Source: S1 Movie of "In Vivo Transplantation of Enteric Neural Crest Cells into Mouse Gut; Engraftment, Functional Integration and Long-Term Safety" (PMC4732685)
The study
The authors grow neurospheres from YFP-expressing enteric neural crest cells of postnatal Wnt1-cre;R26R-YFP/YFP mice, transplant them into the distal colon of other mice, and examine the transplanted cells and their safety.

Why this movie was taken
It tests how transplanted cells relate to the host's own nerves. Recipient colon (ganglionic R26R-YFP/YFP littermates) was removed, stripped of mucosa, pinned serosal side up and loaded with the calcium indicator Fluo-4 (brighter when calcium rises). Widefield greyscale, 20x lens, room temperature. YFP also marks transplanted cells and may add steady signal. Three panels: Control (left), 1 µM TTX, a blocker of voltage-gated sodium channels (middle), Washout (right). Host fibres received a train of electrical pulses (2 s, 20 Hz) from an electrode 200 µm from the nearest transplanted cell or fibre. Acquired at 2 Hz; playback interval, moment of stimulation and scale are not given. Movement was corrected by image registration.

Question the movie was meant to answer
Does fluorescence in the cells and fibres change when host nerve fibres are stimulated, and does this differ between the three conditions?

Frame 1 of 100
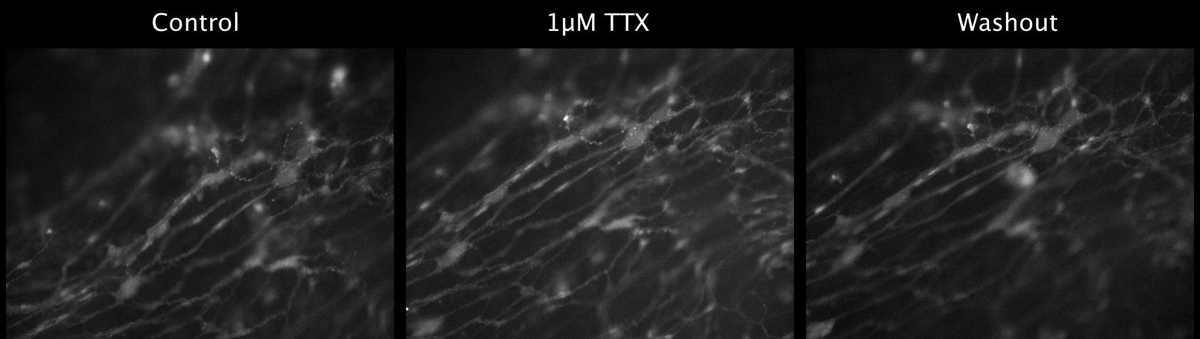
Transplanted enteric neural crest cells have settled in the host colon as a network of cell bodies joined by long processes. The close-up shows a plump cell body giving off several processes, with finely beaded fibres looping beside it. The beads look like varicosities, the swellings from which enteric axons release transmitter. The host's R26R-YFP needs Cre to switch on, so the steadily outlined cells are probably donor-derived, although Fluo-4 can load host neurons, glia and muscle too.

In the enteric nervous system generally, sodium-channel action potentials run along axons and open calcium channels at varicosities. Released transmitter, often acetylcholine, then depolarises the next neuron, and calcium enters it as well. The pulse train asks whether host fibres can drive grafted cells this way. TTX should silence the route and washout restore it, but TTX also blocks the donor cells' own spikes, so sensitivity to it alone would not prove a synapse.

The network appears at rest, although one frame cannot establish that. Much the same cells and fibres are recognisable in all three conditions, evenly and modestly bright. Because YFP adds constant signal, brightness now does not measure calcium; only a change over time will. The blurred round body near the main cell in washout is bright from the start, so it is not evidence of a response.

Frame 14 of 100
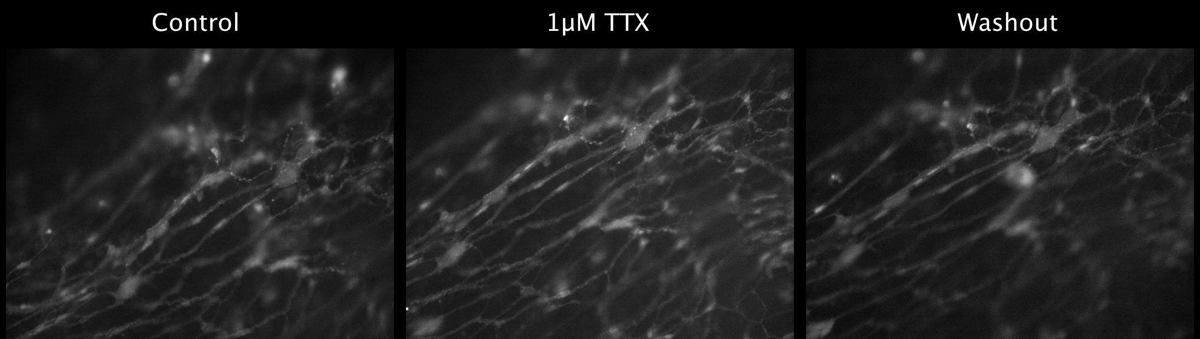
The network is at rest in all three conditions: no cell body or beaded fibre brightens beyond the flicker between neighbouring frames, and no wave of signal travels along a process. This supports the earlier impression of quiet. If each movie frame is one acquisition, it covers about 6.5 s, probably before the pulse train, though its timing is not given.

At rest, neurons generally keep cytosolic calcium low by pumping it out and into stores, so a steady Fluo-4 signal fits cells that are not firing in bursts. It does not prove silence, because single spikes admit little calcium and could be missed at 2 Hz, especially over constant YFP. The control and washout cells are as steady as those in TTX, so there is no visible spontaneous activity for TTX to remove. The washout fibres stay as crisp as they began, so the gut wall is also mechanically quiet.

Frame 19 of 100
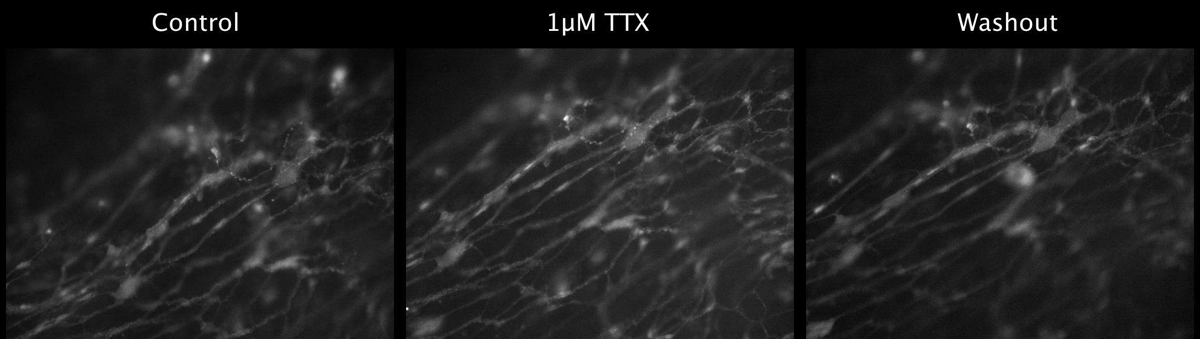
The network is still at rest: over these five frames (about 2.5 s if each is one acquisition), no cell body, process or varicosity brightens beyond flicker in control, TTX or washout. A 2 s, 20 Hz train that recruited these cells would normally raise calcium over several frames, because each spike adds calcium faster than pumps remove it. The steady control cells therefore suggest that the pulses have not yet arrived, although a response too weak to show over the constant YFP remains possible.

The main cell body in TTX carries small bright points that keep their place and brightness. They are probably Fluo-4 trapped in organelles, or autofluorescent granules, rather than local calcium release, which would flash and fade. With control equally quiet, the stillness in TTX cannot yet be credited to sodium-channel block.

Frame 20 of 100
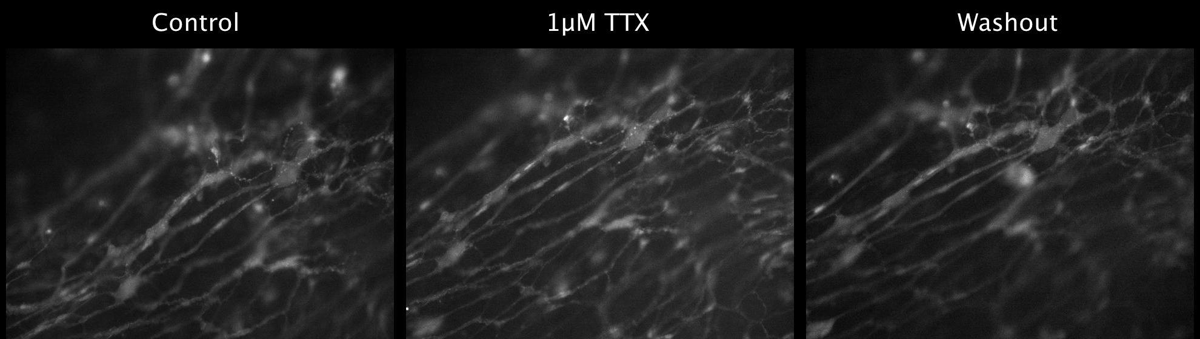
Fibres in control and washout have probably begun to fire, in the same frame: calcium rises by about 13% in the best-responding control fibres and 17% in the washout ones within one frame, about 0.5 s if each is one acquisition. In washout, beaded fibres beneath the thick process and near the main cell stand out; in control, the thick bundle and processes brighten too. A few thin TTX fibres show at most a trace, about 2%. That pattern fits the start of the pulse train, with sodium spikes opening calcium channels along axons and varicosities, and argues that washout has restored excitability.

Thin fibres have little volume, so the same calcium entry raises their concentration faster than in a cell body, where the change is slight. These fibres could be host or donor, so transmission onto grafted cells is not yet shown. The tissue does not move as they brighten, so a focus shift is unlikely, but a calcium response should build, then decay.

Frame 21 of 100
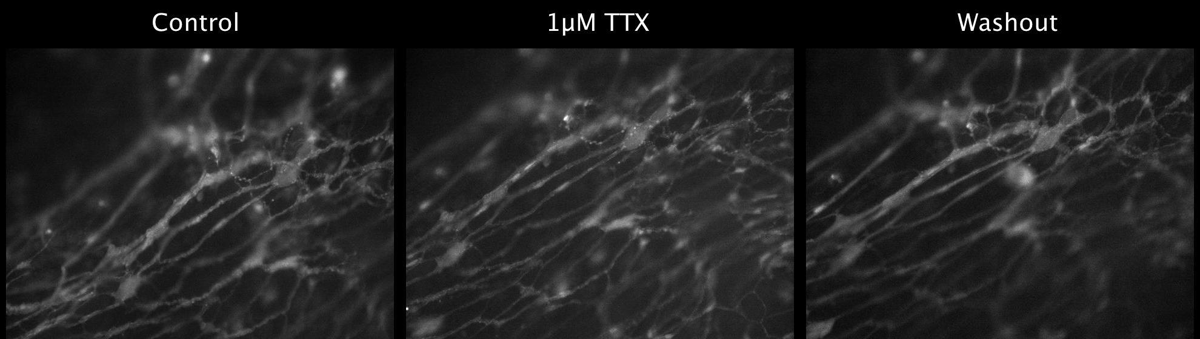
Control and washout fibres are now clearly firing: calcium stands about 43% and 38% above rest in the best-responding fibres, after both began to rise in the previous frame. In control it lights the thick bundle, the processes running to the plump cell body, and thin strands beside the beaded loop. TTX removes most of this, so the response depends largely on sodium-channel spikes. A few thin fibres in TTX nevertheless brighten by about 7% at the same moment; they may be depolarised directly by the pulses or use TTX-resistant sodium channels, since cultured mouse myenteric neurons keep part of their sodium current in 1 µM TTX (PMC3448635).

The processes brighten along their length together, with no visible travelling front. Enteric axons generally conduct at a few tenths of a metre per second, so a spike would cross this field within milliseconds, far too fast for 2 Hz imaging. Blurred, out-of-focus fibres brighten too, which weakens the focus-shift explanation.

The plump cell body rises by only about 9%, and fibres crossing it supply part of that light. A small calcium rise of its own is possible, but direct excitation could cause it, so a synapse onto donor cells remains unproven.

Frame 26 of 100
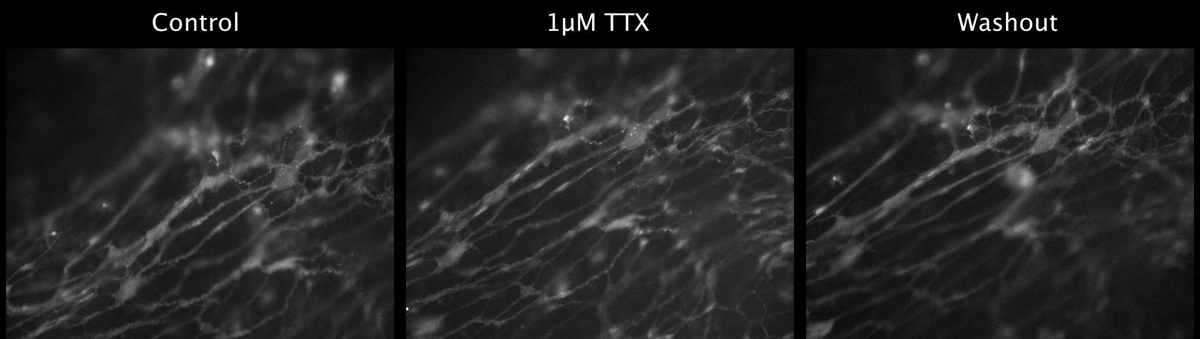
Control and washout fibres have held their calcium near its peak through frame 24 and are now clearing it. From the first rise, the plateau lasts about four frames, or 2 s at one acquisition per frame, which matches the stated train length; calcium therefore probably stays high while pulses drive entry, then falls as pumps, exchangers and stores outpace it. The rise, plateau and slower fall strengthen firing over focus shift. In TTX, the few thin fibres that brightened stay slightly raised.

The gut wall also begins to move in control and washout at about frames 23–24, shortening mainly along one axis by about 1–2% by frame 26, while TTX tissue stays still. A nerve-driven contraction is the likeliest cause: stimulated motor fibres act on the muscle, whose slower coupling explains a lag of about 1.5–2 s behind the fibres' calcium.

The plump cell body keeps most of its small rise as neighbouring fibres fall. That suggests slower calcium clearance in a larger volume, although fibres crossing it and out-of-focus light contribute.

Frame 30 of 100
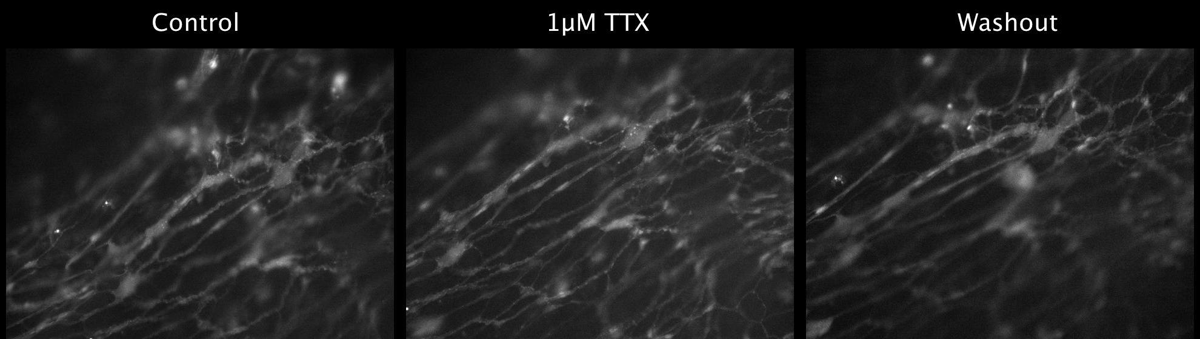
The control tissue is contracting as its fibres go on clearing calcium. It has shortened along one axis by roughly 4% since rest, washout by about 2%, and TTX hardly at all. The wall shifts in depth as well: around the plump cell body, one beaded strand on its far side drops out of view and the small fibre mesh beside it softens, while edges of the thick bundle sharpen. In washout, the deeper fibres and the round body also soften and dim.

Firing enteric motor neurons normally contract or relax the muscle beneath the plexus, and image registration corrects whole-field motion but not deformation or depth. The shortening began within about 2 s of the fibre response in both excitable conditions and is missing in TTX, so nerve-driven contraction is much likelier than drift. Some of the apparent fading and sharpening of individual strands is therefore movement, not calcium.

The plump cell body stays about 10% above rest, with no delayed second rise. Nothing here demonstrates late synaptic drive onto it.

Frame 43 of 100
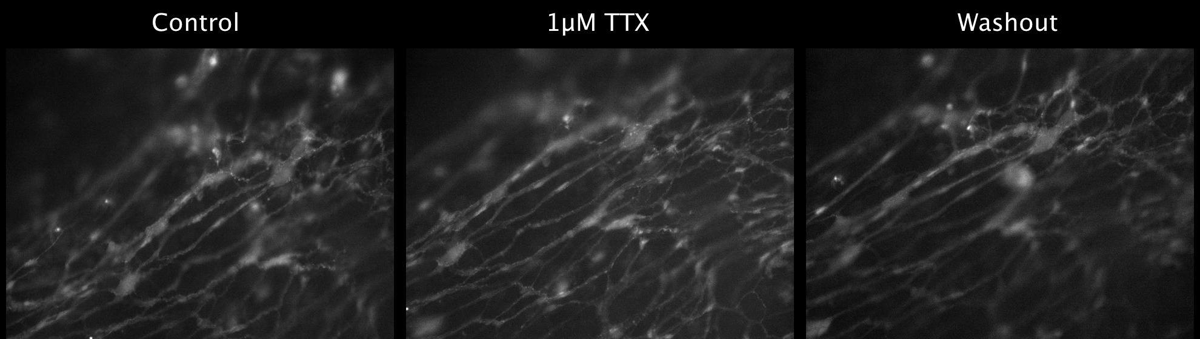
The stimulated fibres are settling back toward rest while the muscle holds its contraction. Over these 13 frames (about 6.5 s if each is one acquisition), control processes and the plump cell body dim gradually and washout fibres fade a little, with no second rise in either. This slow tail fits pumps, exchangers and mitochondria removing the last of the calcium, although Fluo-4 or YFP bleaching or slight defocus could cause dimming this small. TTX cells stay nearly steady, with a slow change of focus.

No delayed or repeated activity follows the first response. The network therefore shows no reverberating firing, and no slow synaptic excitation, which in enteric neurons generally lasts many seconds, large enough to appear as a separate later rise over the constant YFP.

Shortening of the control tissue peaks at about 4% near frames 34–37 and has eased only slightly; washout peaks at about 2%. The small mesh beside the control cell body therefore stays soft. Smooth muscle generally relaxes over many seconds, so the failure to spring back does not argue against nerve-driven contraction.

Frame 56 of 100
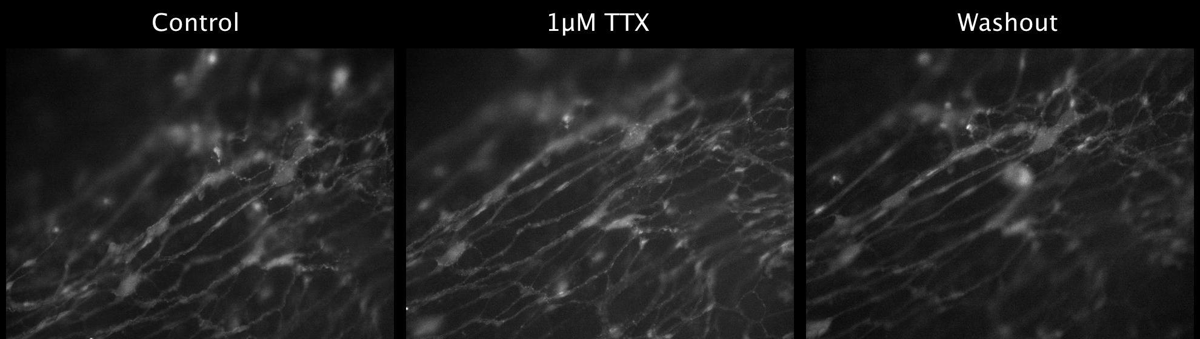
The fibres are at rest again: over these 13 frames (about 6.5 s if each is one acquisition), no cell body, process or varicosity shows a new calcium rise in control, TTX or washout. The calcium difference between conditions was therefore confined to the presumed pulse train and its decay, so the fibre response was probably evoked rather than part of ongoing activity.

Enteric glia generally answer transmitter, especially ATP, with calcium rises that start late and last seconds. No such delayed signal spreads among the cells here, although glia may be poorly loaded or out of focus.

The muscle is slowly relaxing. Shortening eases from about 4% to 3% in control and from about 2% to 1.5% in washout, and the beaded strand arching beyond the control cell body comes back into focus while the cell body grows no brighter. Varicosities filling with calcium would brighten quickly and then fade, so the strand's return marks the wall moving back in depth. Relaxation over many seconds supports a nerve-driven contraction, with slow drift adding little.

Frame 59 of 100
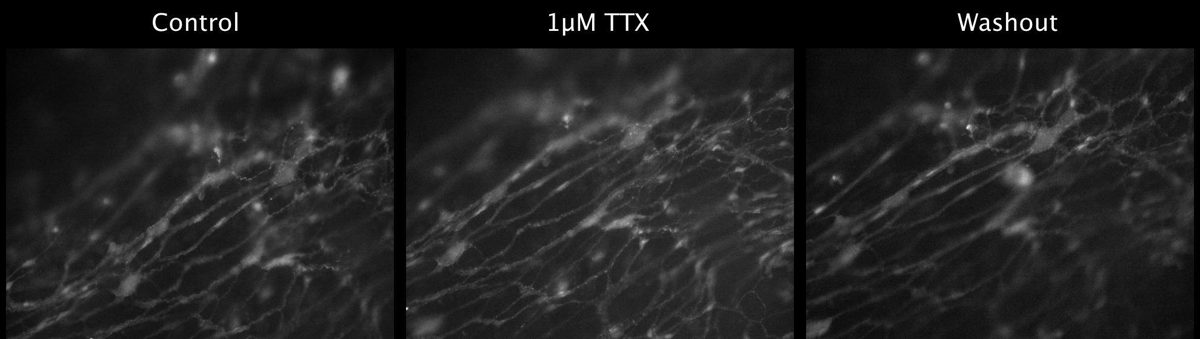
The fibres stay at rest in all three conditions. Over these three frames (about 1.5 s if each is one acquisition), no cell body, process or varicosity shows a calcium rise that outlasts the flicker between neighbouring frames. In control, the plump cell body, the beaded loop and the strand arching beyond it hold nearly the same brightness, so calcium entry and removal are probably balanced again, although steady YFP could hide small changes.

The fine mesh beside the control cell body does not brighten and fade as firing fibres would. The gut wall goes on relaxing very slightly and remains about 3% shorter than before the response, so the muscle has not fully recovered. With control and washout as quiet as TTX, this interval adds nothing to the case for sodium-channel dependence.

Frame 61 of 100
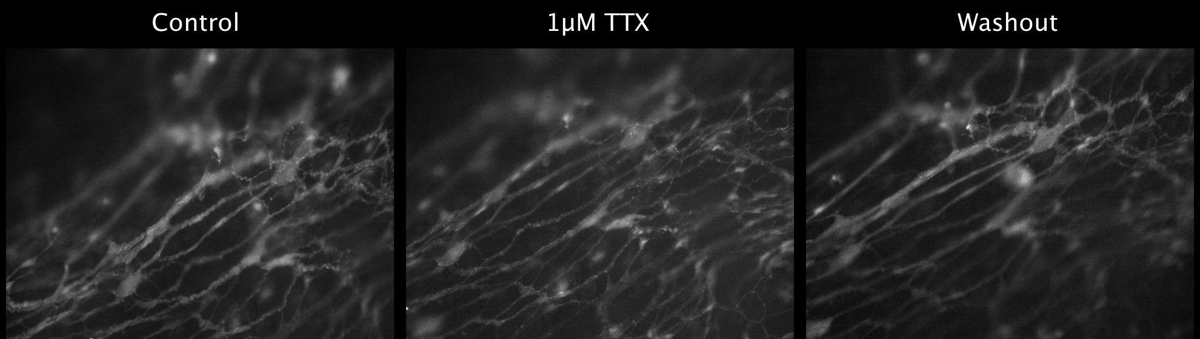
Control and washout fibres are firing a second time, and again both begin in the same frame, frame 60. By frame 61 calcium stands about 37% above its level just before in the best control fibres and 33% in washout; a few thin TTX fibres rise by about 6%. The response comes 40 frames after the first (about 20 s if each is one acquisition). The tissue has shifted and focus differs from the first response, so this is a new event rather than a replay, and a second timed pulse train is likelier than spontaneous firing. The fibres have recovered enough sodium-channel availability and calcium clearance to respond again, which strengthens the case that most of the response is TTX-sensitive.

In control, the thin strand crossing from the beaded loop over the processes stands out again, as strands there did in the first response. It probably carries little YFP and could be a host fibre beside donor processes, but contact is not transmission. The plump cell body brightens by about 9%, partly from overlying fibres. Washout's round body barely changes, arguing against brighter illumination.

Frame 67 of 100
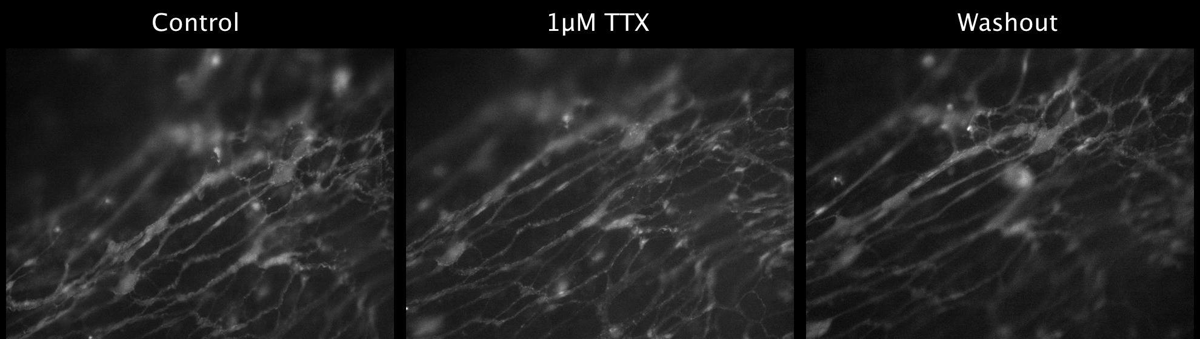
The fibres held their second calcium rise through about frame 64 and are now clearing it. As before, the plateau lasts about four frames, close to a 2 s train, before control's thick bundle, the processes reaching the plump cell body and the washout fibres dim. Removal by pumps, exchangers and stores probably explains the fall, helped in appearance by tissue movement. The few responding TTX fibres lose some of their small rise.

The gut wall contracts again. From about frame 64, control tissue shortens from 2.5% to over 4% relative to its first resting length and washout from about 1% to 2%, while TTX stays still. The same delay of about 2 s behind the fibres makes nerve-driven muscle contraction the likeliest cause.

The thin strand below control's beaded loop fades with the fibres, while the loop's varicosities stay visible. That supports a strand with little steady YFP, but does not settle whether it is host or donor.

The plump cell body keeps most of its small rise and shows no separate, later peak. Synaptic drive remains unproven.

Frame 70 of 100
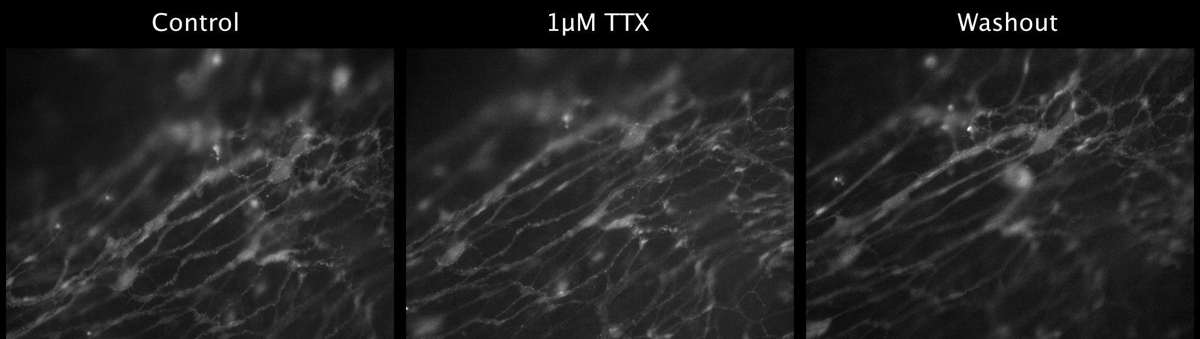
The control and washout fibres have lost most of the calcium from the second response, and the fade is slowing. Washout fibres are nearly back to their earlier level, and the control bundle and the processes reaching the plump cell body dim further over these three frames (about 1.5 s if each is one acquisition). The slowing fade fits pumps and exchangers, whose work drops as calcium approaches its resting level.

The main event is now mechanical: the control tissue goes on contracting, its shortening passing 5%, while washout passes 2% and TTX stays still. The fine mesh beside the plump cell body softens and the network slides as the wall shortens. A similar movement came at the same delay after the first response, so nerve-driven contraction is well supported, and it is larger this time, because the muscle had not fully relaxed before the second pulses arrived.

The plump cell body shows no late rise, so this second decay adds no evidence for delayed synaptic drive.

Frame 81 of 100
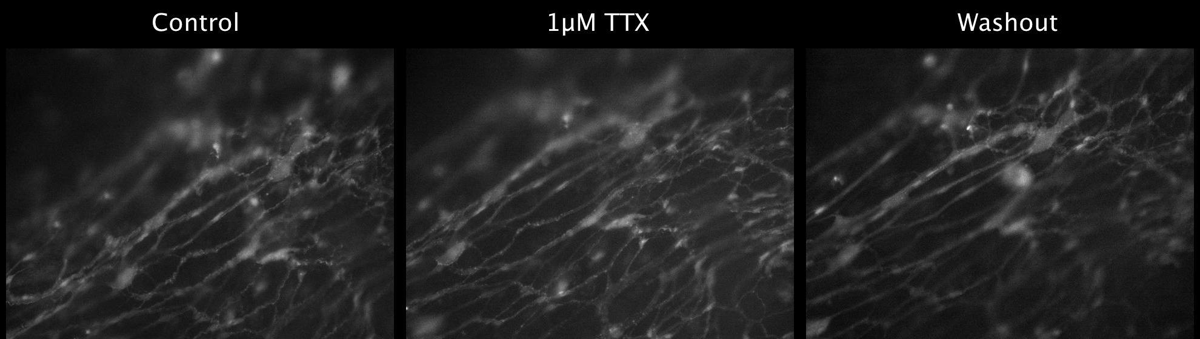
The control and washout fibres have settled back toward rest after the second response, while the muscle holds its contraction. Over these 11 frames (about 5.5 s if each is one acquisition), the control bundle and the processes reaching the plump cell body fade slightly and washout's deeper fibres do likewise. Pumps, exchangers and mitochondria are probably removing the last extra calcium, though bleaching or defocus could cause so small a loss.

The plump cell body loses its small rise gradually and shows no late peak, and its varicose neighbours do not flash. Slow synaptic excitation or a glial calcium wave, which would normally appear as a later rise outlasting the fibre response, is therefore not visible here, although steady YFP could hide a weak one.

Shortening of the control tissue levels off at nearly 6% around frames 74–77 and then barely eases; washout levels off near 3%, and TTX does not shorten. The mesh beside the cell body keeps its changed focus, as expected while the wall stays contracted.

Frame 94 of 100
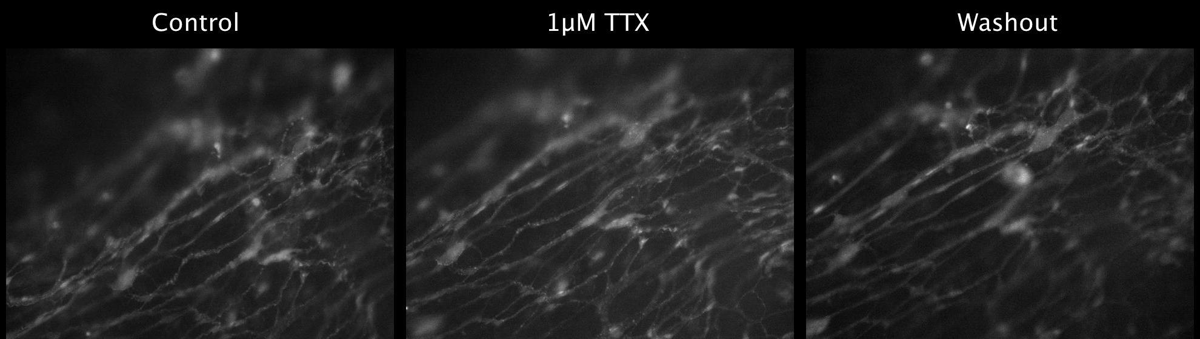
The fibres stay at rest while the muscle relaxes. Over these 13 frames (about 6.5 s if each is one acquisition), no cell body, process or varicosity in control, TTX or washout shows a new calcium rise, so neither delayed transmission nor a glial response is visible.

In control, the beaded strand arching beyond the plump cell body gradually becomes crisper, while the cell body itself does not brighten. Calcium entry would light the strand quickly and then fade, so a slow return in depth is likelier. It accompanies an easing of the tissue's shortening from about 5.5% to 4.6%, and washout eases from about 2.6% to 2.1%. The same return followed the first response at about the same delay. Steady drift would not reset and repeat, but muscle slowly relaxing after each nerve-driven contraction would. TTX tissue shows only a slow drift, with no contraction to relax from.

The second response is therefore separate evidence: fibres fired, and muscle contracted and relaxed, twice in the excitable conditions, whereas TTX left only a weak signal in a few fibres and no contraction.

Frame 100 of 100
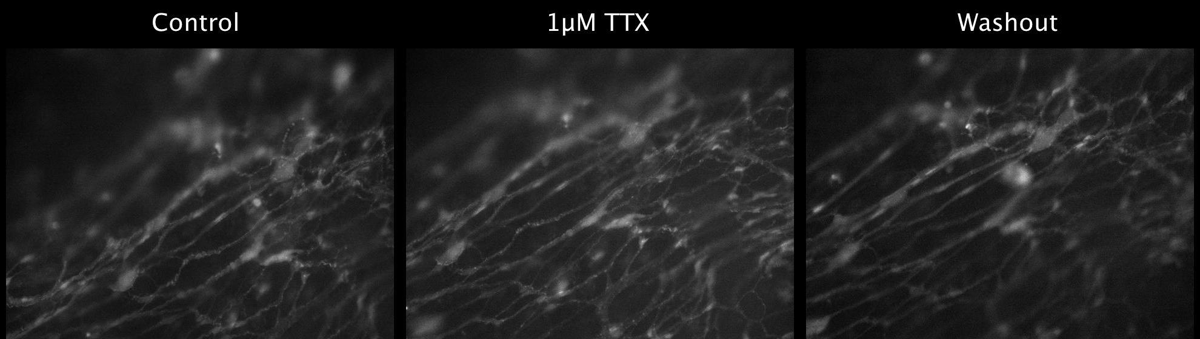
The control, TTX and washout fibres remain at rest to the last frame. No process or varicosity begins a third calcium rise, although frame 100 comes 40 frames after the second response began and a third train on the same schedule would have been due; either none was given or it came too late to record. The control and washout tissue is still relaxing, about 4% and 2% shorter than before the first response.

Taken together, the movie shows two brief fibre calcium transients in control and in washout, each followed within about 2 s by muscle contraction. In TTX only a few thin fibres respond weakly and the tissue never contracts. That fits largely reversible dependence on sodium-channel spikes, with a small component that resists TTX. The plump cell body rises by roughly a tenth and falls more slowly than the fibres beside it, so it probably takes up some calcium. Because donor spikes are also TTX-sensitive, direct excitation remains possible; blocking transmitter receptors would test for synapses.

